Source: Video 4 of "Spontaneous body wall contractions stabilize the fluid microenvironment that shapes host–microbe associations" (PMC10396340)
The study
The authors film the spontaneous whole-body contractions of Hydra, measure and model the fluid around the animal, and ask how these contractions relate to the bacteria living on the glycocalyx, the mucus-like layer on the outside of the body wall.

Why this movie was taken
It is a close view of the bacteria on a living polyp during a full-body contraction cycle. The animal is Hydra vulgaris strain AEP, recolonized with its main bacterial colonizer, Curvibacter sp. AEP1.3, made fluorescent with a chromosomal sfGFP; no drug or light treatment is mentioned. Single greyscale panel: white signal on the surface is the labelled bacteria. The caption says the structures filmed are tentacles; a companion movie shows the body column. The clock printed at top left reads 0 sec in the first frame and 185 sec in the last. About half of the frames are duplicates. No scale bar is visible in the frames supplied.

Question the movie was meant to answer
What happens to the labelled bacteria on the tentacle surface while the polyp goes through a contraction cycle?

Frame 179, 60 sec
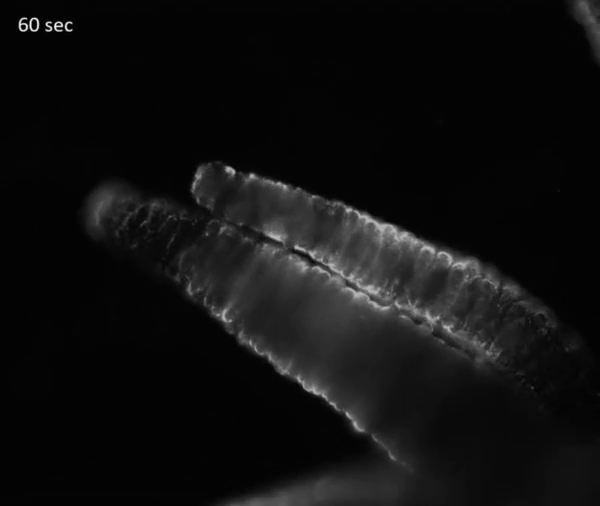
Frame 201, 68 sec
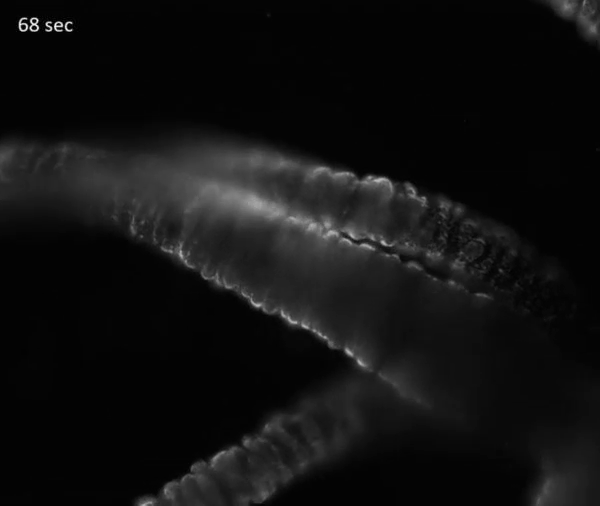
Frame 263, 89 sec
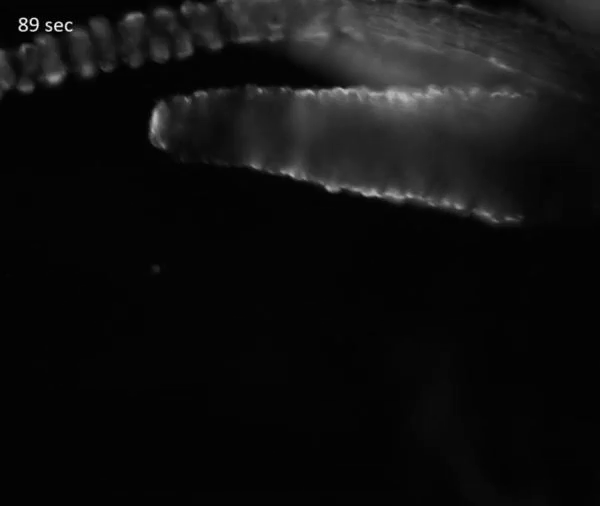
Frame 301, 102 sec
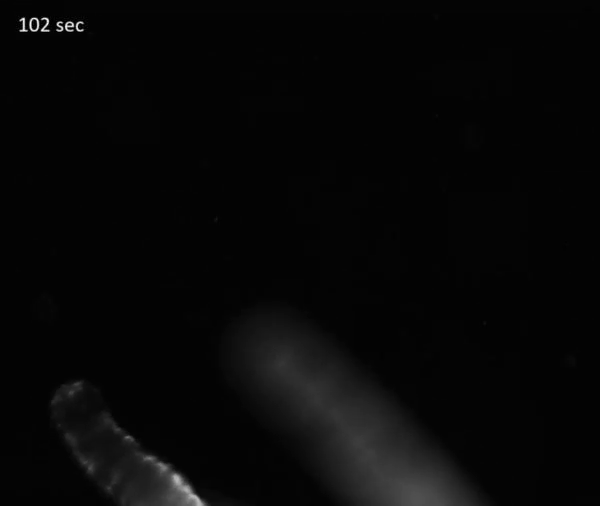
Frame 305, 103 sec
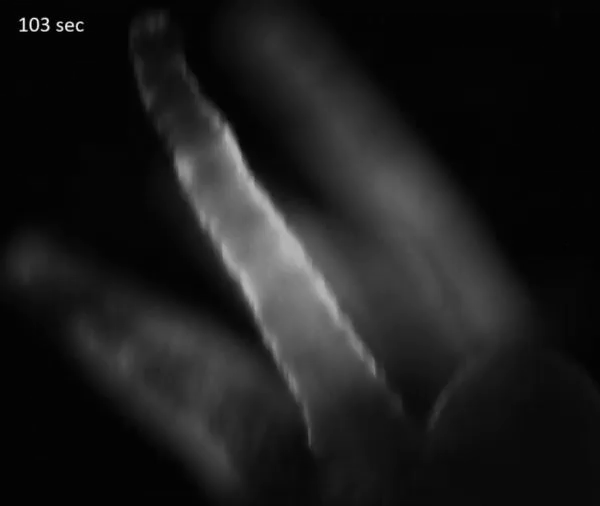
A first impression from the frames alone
The same sharp step in bacterial coverage, dense toward the base and sparse toward the tip, recurs on at least two differently shaped tentacles. Seen: frames 140 to 234 show a stout tentacle whose continuous rim and inner glow stop abruptly, leaving a dim outer part with only thin cell outlines. Frames 296 to 389 show the same step on a tentacle that was slender just before, with a bright band across it and an outer-flank clump that persists through repeated flicks. Inference: recurrence makes one chance patch less likely and suggests a positional rule along the tentacle. Tentacle cells are known to be displaced toward the tip and lost there, so cell age could set it, as could glycocalyx thickness, cell type or a recolonization front frozen in place. Caveat: re-aiming makes it hard to prove these are different tentacles, although the shapes and neighbours at 89 to 100 s support it.

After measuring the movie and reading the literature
Bacteria thin out near some Hydra tentacle tips
On two of five measurable tentacle tips in one film of Hydra, the glowing bacterial signal drops about two- to four-fold just short of the tip and falls again at the base, and the boundary keeps its place while the tentacles move; the cause is untested.

No stack, unlabelled polyp or second animal with visible tips exists in this material, so cause cannot be tested and the pattern rests on one clip.

Within it, 2 of 5 measurable tentacle tips show a clear drop in labelled Curvibacter. On the stout tentacle A, core signal 140-190 pixels from the tip is 1.55-3.2 times that at 30-80 pixels, in five profiles; on the dome-side tentacle C it is 3.4-4.5 times, in four profiles. The outlines change as well: 1.4- to 8-fold on A, 2.1- to 4.1-fold on C. C's edge stays 108-116 pixels from its tip in 25 of 25 tracked frames spanning its flicks, and is visible both when C is slender and when it re-extends. The edge thus travels with the tissue. Out-of-focus light probably enlarges the inner step, but does not readily explain the outlines.

A and C are very probably two tentacles. The same order of four tentacles is seen before and after the stage jump at frame 286, with A and C together in frame 287.

The other three tips speak for caution. B is gradual, D's outlines hardly change, and E is only 1.2-1.6 times dimmer at its tip. A's extreme tip is bright, so its sparse zone lies behind the tip. A's edge has two stages.

The first reader's 'dense toward the base' is wrong. Signal falls again at the base on A, B, C and thin tentacles, and in Video 5. On A and C the pattern is a band.

The base has a known likely explanation: the antibacterial neuropeptide NDA-1 is strong there and in the hypostome, and Curvibacter is sixfold rarer in the head than on tentacles (PMC5614986). The outer edge has none. Labelled Curvibacter grows through a patchy stage at 48 hours before dense cover at 72 hours (PMC5861309), and I found no recolonization time for this polyp, so a patchy coat is the plainest cause. Tissue age alone predicts the reverse, since tentacle tissue moves tipward (established knowledge).

The source paper displays A's step in Figure 4-figure supplement 4D without comment. Its Figure 1A shows another labelled polyp without obvious dark tips, which counts against a general rule. Figure 4 and the checklist add nothing on tips.

What remains new is small: a tissue-fixed sparse zone near the tip of two tentacles. Whether a host rule sets it is open.

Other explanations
1) Focus: A's tip is focused on its near surface, its thick part at mid-plane (A140). For: core texture differs (relative contrast 0.31 distal, 0.04 proximal). Against: distal part is not blurred; step persists in A280 and C397 where proximal surface is in focus. 10% as main cause. 2) Thickness adding out-of-focus light: for, A and C taper, and a blurred tentacle behind C adds glow to one flank; against, rims change and slender C294 keeps a 4.5-fold core ratio. 12% as main cause; it probably inflates core ratios. 3) Autofluorescence of tissue or lumen: for, smooth inner bands in A260; against, rims change too. No unlabelled control. 8%. Shares of cause if the drop is real: 4) patchy or incomplete recolonization 50%: fits weak or absent steps on B, D, E and patches at 48 h in PMC5861309; against, similar place on A and C. 5) Loss of cells, nematocysts or bacteria at the tip, or tissue age, 20%: simple time-to-accumulate predicts the reverse, and A's bright cap does not fit a loss that peaks at the tip. 6) Local host factor (peptide, glycocalyx, cell type) 30%: established for the base, untested near the tip.

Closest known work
Nearest: PMC5614986 (opened, passages): Curvibacter more abundant in tentacles, sixfold lower in head tissue; NDA-1 strong at hypostome and tentacle base; knockdown raises head and foot abundance. Same: uneven Curvibacter and a likely reason for the sparse base. Differs: tentacles pooled whole. PMC5861309 (opened, passages): labelled Curvibacter in patches at 48 h, dense at 72 h, highest on tentacles, in lines along epithelial cells. Same: labelled bacteria, patchiness. Differs: no tip boundary in the passages read; figures not viewable. PMC10945409 (opened, passages): antimicrobial peptides with restricted expression, including Hym121 in tentacle neurons; no tip map in the passages read. PMC10396340 (source, opened): shows but does not describe the step. PMC7374058, PMC7432292: not opened. Left as new: only the subterminal sparse zone on two tentacles.

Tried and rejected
Rejected: 'dense toward the base'. Rejected: drift or repeated frames as cause (one near-duplicate pair by my threshold; step follows the tip). Withdrawn after re-check: counting B and D as repeats of the same step, since D's rims change only 1.11- and 1.42-fold and B is gradual. Relative contrast as a focus test is weak, because the focal plane differs along A; C294 is also less contrasty at its tip. E was re-measured away from the crossing and is weak. Cell-ring counts were too coarse to report. Searches for tentacle-tip bacterial density found nothing specific, in a title-and-abstract search only.

